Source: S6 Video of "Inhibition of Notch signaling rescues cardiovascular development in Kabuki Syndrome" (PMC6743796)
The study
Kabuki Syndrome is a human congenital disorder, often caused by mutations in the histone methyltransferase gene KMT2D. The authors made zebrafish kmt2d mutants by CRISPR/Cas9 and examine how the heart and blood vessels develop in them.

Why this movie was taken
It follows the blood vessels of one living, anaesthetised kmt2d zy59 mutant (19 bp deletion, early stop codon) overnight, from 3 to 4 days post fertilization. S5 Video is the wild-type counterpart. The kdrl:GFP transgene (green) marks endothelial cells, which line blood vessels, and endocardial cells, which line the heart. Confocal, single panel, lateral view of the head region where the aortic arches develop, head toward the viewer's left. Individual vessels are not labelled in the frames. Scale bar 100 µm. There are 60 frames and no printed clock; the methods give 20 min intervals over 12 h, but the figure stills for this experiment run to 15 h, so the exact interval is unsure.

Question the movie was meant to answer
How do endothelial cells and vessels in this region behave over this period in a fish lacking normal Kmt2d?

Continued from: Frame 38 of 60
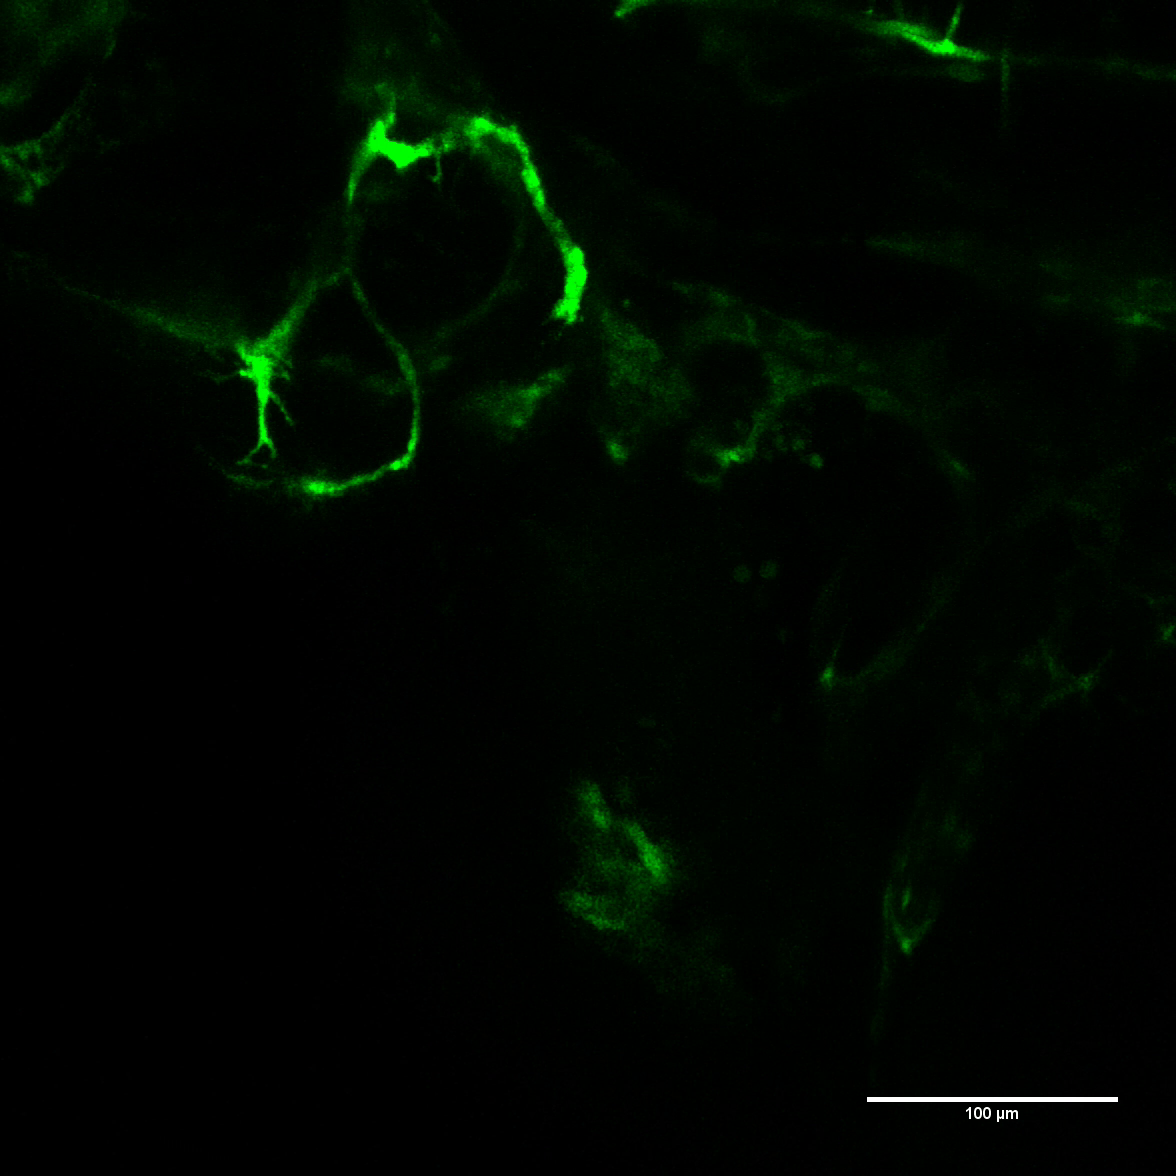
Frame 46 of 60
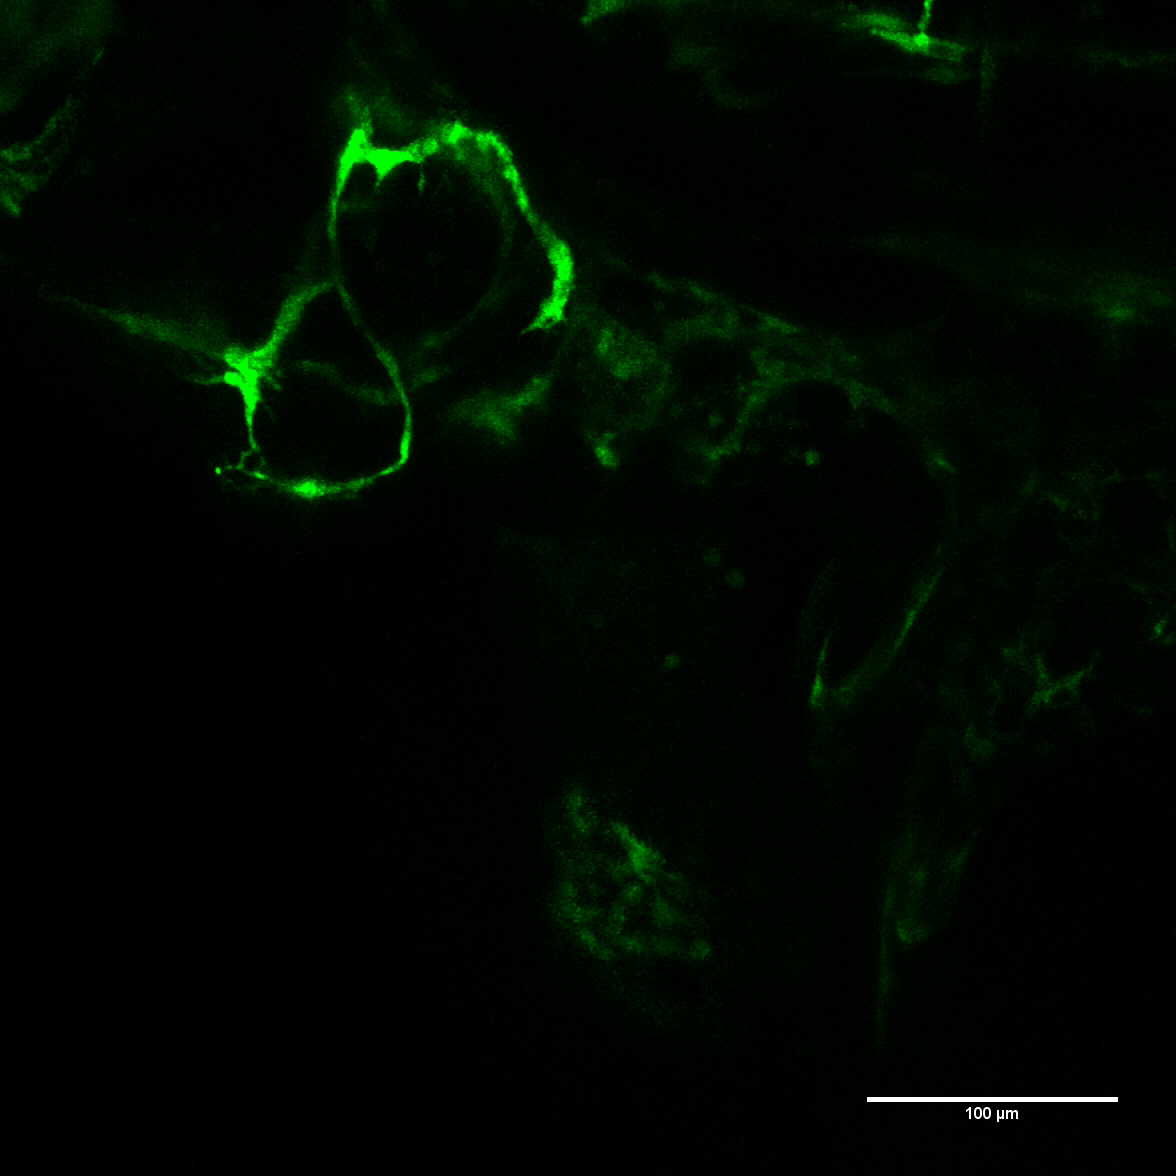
Two endothelial tips are strengthening their contact at the ventral gap I have been following. The headward process's fork has drawn into a small closed loop. The thread along its base has brightened and now runs as a nearly continuous line to the looped vessel's thick end, the strongest link seen here so far. A bright knob has also appeared at the headward end of the same thread. In other zebrafish vessels, contact between tip-cell filopodia is followed by a junctional ring and then a luminal pocket (PMC8380458); here contact looks likely, but no junction marker is present and no lumen is visible. The headward process has narrowed, and its posterior spike has shortened.

The Y-shaped link has held and brightened together with the looped vessel's upper segment, which is continuous again. So that segment had not regressed, and both changes fit a return to focus. Dorsally, the fork and posterior neighbour are joined by stronger signal, probably a second contact consolidating. The neighbour's blunt end has turned headward and drawn into a point, suggesting renewed probing.

The endocardial signal in the heart is changing too: over the last three frames it begins to show the same mesh each time, where earlier its pattern shifted at nearly every frame. The heart may be slowing. Endothelial cells in this mutant can still link up, although whether they do so normally needs the wild-type comparison.

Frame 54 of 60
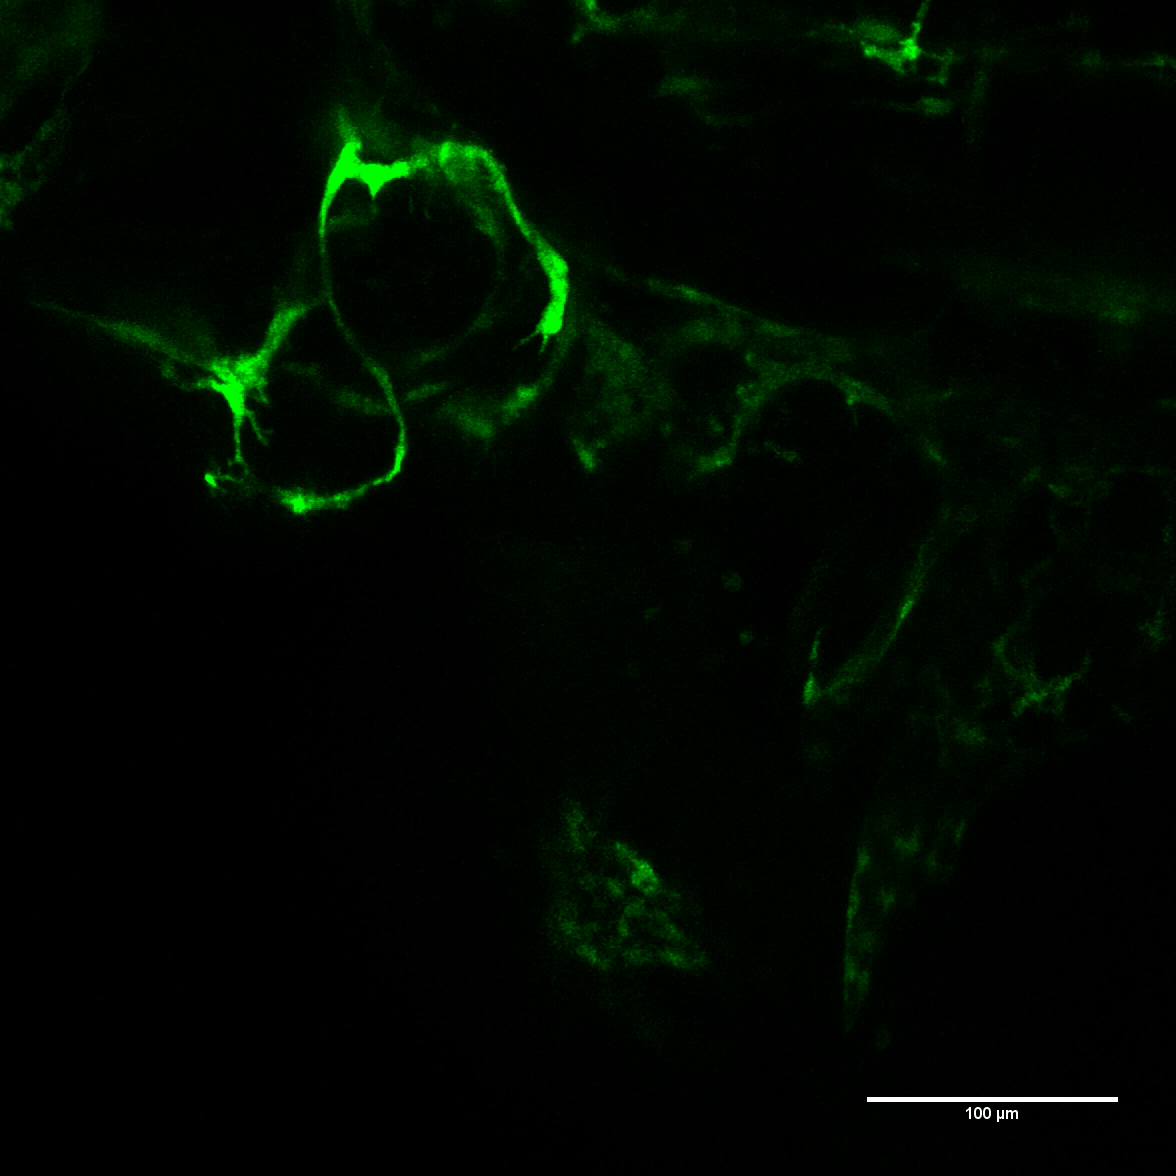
The heart has probably slowed sharply or stopped, while the endothelial cells keep their recent contacts without turning them into visible tubes. The endocardium now shows the same resolved mesh frame after frame; in the first quarter of the movie its pattern changed almost completely between frames. A coincidence of beat and scan is less likely over so many frames, although nothing here reports the beat directly. In other zebrafish vessels, reduced flow destabilises new connections and impairs their lumens, most clearly when Svep1 is also missing (PMC8977097). Poor flow, earlier or now, could therefore contribute to what these contacts do next.

At the ventral gap, the small loop tightens to an opening of about 4 µm and the mesh persists as fine threads, while the strand between it and the looped vessel's thick end has faded to roughly half its peak. Kdrl:GFP is concentrated in that thick end and in a small forked knob on the headward side. The contact is probably still filopodial, although a small focus change could also dim thin threads.

The headward branch's posterior spike has regrown to roughly 20 µm ventrally. The dorsal link holds, but filopodia it sent into the enclosed space lengthened and are now shorter. The neighbour's pointed end has broken into short threads with little advance, and its thick terminal body has elongated as the segment above narrowed, consistent with a cell body shifting toward the tip. The Y-shaped link remains, slightly dimmer.

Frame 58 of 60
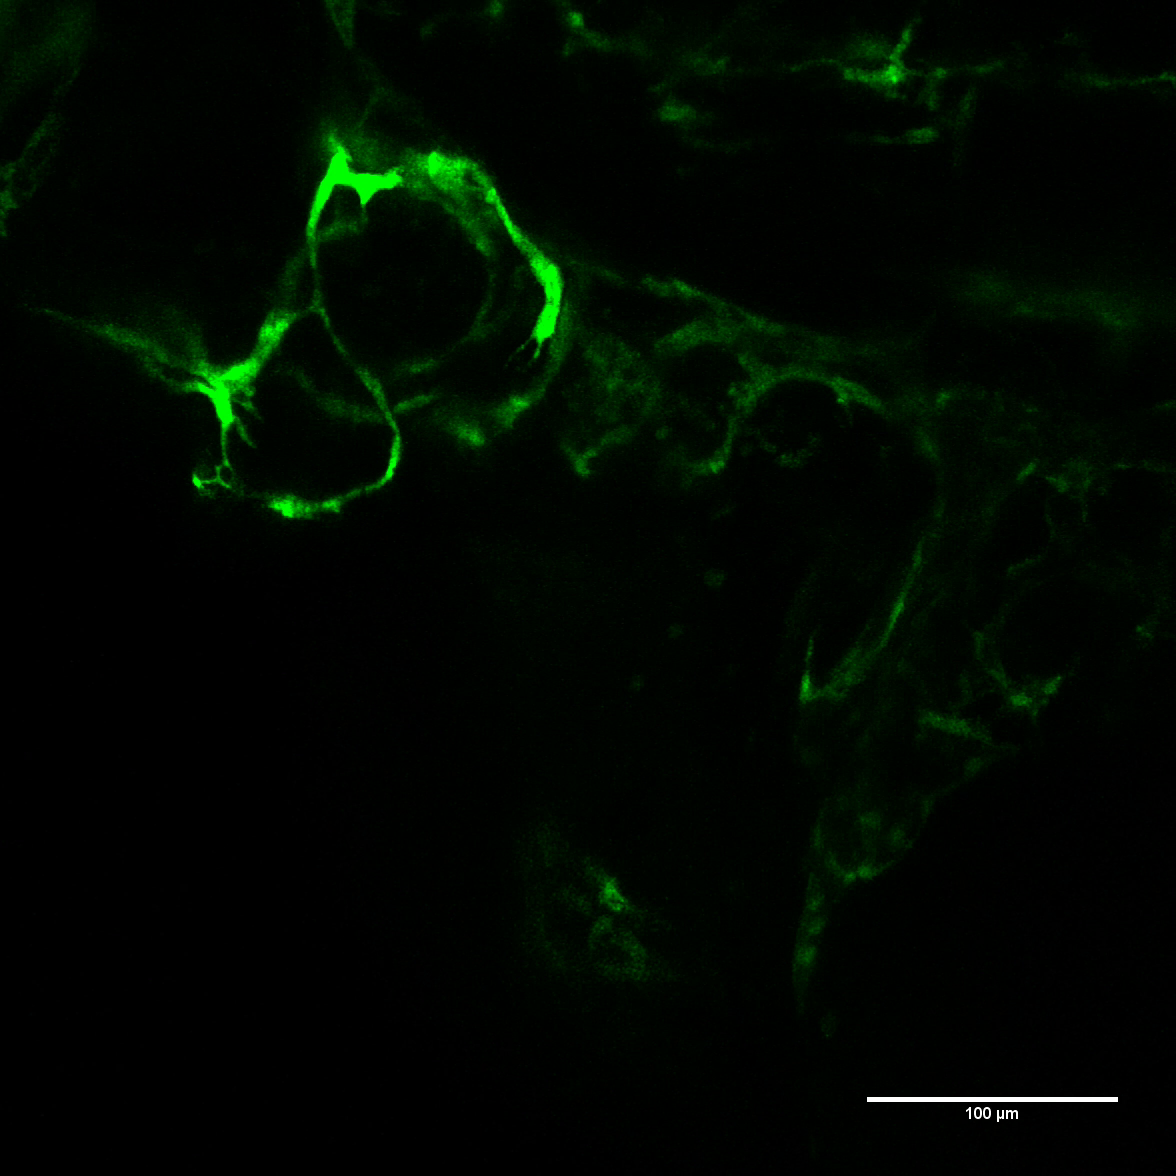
The endothelial cells are holding their contacts and reshaping the finest processes, but not building new tubes. At the ventral gap, the headward process's small closed loop persists with an opening of about 4–5 µm, still linked by a thread to the forked knob. This is probably an arrangement of fused or crossed filopodia; its rim is thin and nothing marks a junction or an inner surface, so I would not call it a lumen. The looped vessel's thick end is still separated from it by only very faint signal, so a stable bridge has not formed.

The posterior neighbour's tip has lengthened its threads slightly while its thick body barely advanced: probing again without net migration.

The Y-shaped link persists, and a second band of kdrl:GFP, faint at this site since early on, now stands out alongside the looped vessel dorsal to the junction. Deeper vessels sharpen too, and the vein running down toward the yolk, probably the common cardinal vein, comes into view with a rounded, cell-rich end and a network behind it. A shift of the larva or of focus explains these together better than new growth does. The heart's mesh still resembles itself from frame to frame but shrinks from view, which fits the same shift, so the apparent arrest has probably not reversed.

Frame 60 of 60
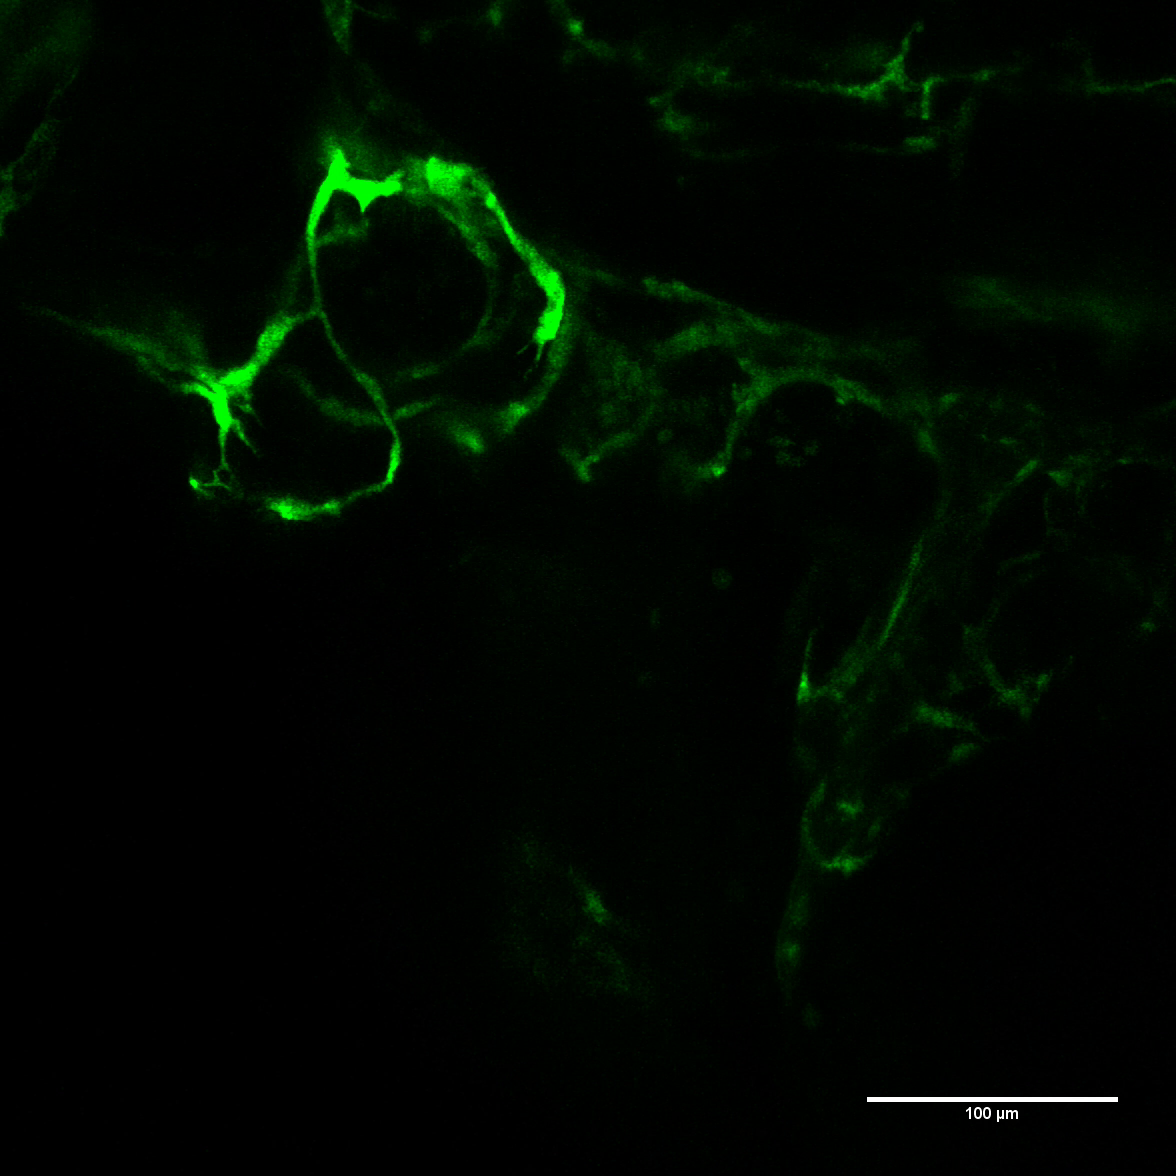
The endothelial cells end the movie still probing, with their contacts held but no new tube visible in this plane. At the ventral gap, the tiny loop persists but its threads are fainter, and the looped vessel's thick end still stops short of it. Probably a filopodial contact survives without enough cell body moving in to widen it. The posterior neighbour rearranges its terminal threads with almost no advance. Dorsally, the bridge between the fork and this neighbour has dimmed a little but is still about twice its strength early in the movie; it could be a kept contact or partly overlap with deeper tissue now in view. The Y-shaped link remains equally ambiguous. Endocardial signal has almost left the plane.

Overall, endothelial cells in this mutant remain motile and can extend, withdraw and bring processes together, so loss of normal Kmt2d does not abolish sprouting. What they did not show clearly is a step from contact to lumen. In the wild-type counterpart, arch-region vessels are already tubes, with a measured stem about 12–15 µm across and paired walls, whereas this mutant's looped vessel is a strand about 3–4 µm wide. That fits delayed or failed tube formation, but it is one fish of each kind, the planes may differ, and weak or absent heartbeat late in the movie could contribute.

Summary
Kdrl:GFP-labelled endothelial cells build vessels by extending filopodia, moving cell bodies along existing strands and joining neighbours. In other zebrafish vessels, VEGF and Notch balance tip behaviour, and filopodial contact is followed by a junctional ring and a luminal pocket (PMC8380458). Kmt2d could influence those gene programmes, but the movie does not show them. Frame 60 falls about 12–20 h after frame 1, depending on the true interval.

The main vessel layout held throughout. Over the first quarter (frames 1–17), a single thread bridged the ventral gap between the headward process and the looped vessel (frames 7–9) and was lost by frame 14. A bulge in the looped vessel also formed and disappeared, as a cell body passing or rounding up would. By frames 31–33 the two tips had probably touched again, closing a small loop. The link was strongest at frames 45–46, then faded to fine threads through frame 60, with no visible lumen. The posterior neighbour kept probing with little net advance. From about frame 44 the endocardium showed the same mesh in frame after frame, so the heart had probably slowed or stopped. The Y-shaped link was faintly visible at the start and came back into focus; the dorsal link strengthened but may partly be overlap.

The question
This movie answers the question partly. In this mutant, endothelial cells remain motile: tips extend and withdraw processes of 15–20 µm, and frames 31–60 show a probable, lasting filopodial contact. Loss of normal Kmt2d therefore does not abolish probing or contact. No contact clearly became a tube. In the wild-type counterpart (S5 Video), a head-side vessel stem is already about 12–15 µm wide and arch vessels behind it show paired walls, while the mutant's looped vessel is a strand about 3–4 µm wide. Most structures that appear late (frames 54–60) could have drifted into focus, so they do not prove growth. One fish of each genotype, possibly at different depths and with a failing heart in the mutant, cannot separate a vessel defect from delay or poor flow.

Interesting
1. The mutant's endocardial pattern changes at nearly every frame early on, then repeats itself (frames 44–55); the wild-type heart never settles like this. Slowing or arrest is the likely reading, with moderate to high confidence; genotype, anaesthetic and long mounting are all possible causes. Fast brightfield heart-rate recordings in mutants and siblings would test this.

2. The ventral contact is made, lost and remade, yet the looped vessel's thick end stays short of it to frame 60. Cells may be failing to stabilise junctions or move their bodies in; low flow could contribute, because reduced flow and loss of Svep1 both impair new zebrafish vessel connections (PMC8977097). I am moderately sure of the separation, but not its cause. Junction reporters (VE-cadherin or ZO-1) with full z-stacks, and flow-matched siblings, would test this.

3. Faint bodies near the posterior arch branches look like short streaks in frames 1–9 and are round, about 5–8 µm across, from frame 13 on. A similar body lies ventral to them in frames 13–60 and stays in much the same place, so it is probably lodged, not circulating. They could be blood progenitors retaining kdrl:GFP, perhaps near the forming thymus, or endothelial debris or autofluorescent cells. Confidence is low. A blood-progenitor reporter such as cmyb, a cell-death dye and non-transgenic controls would distinguish these.

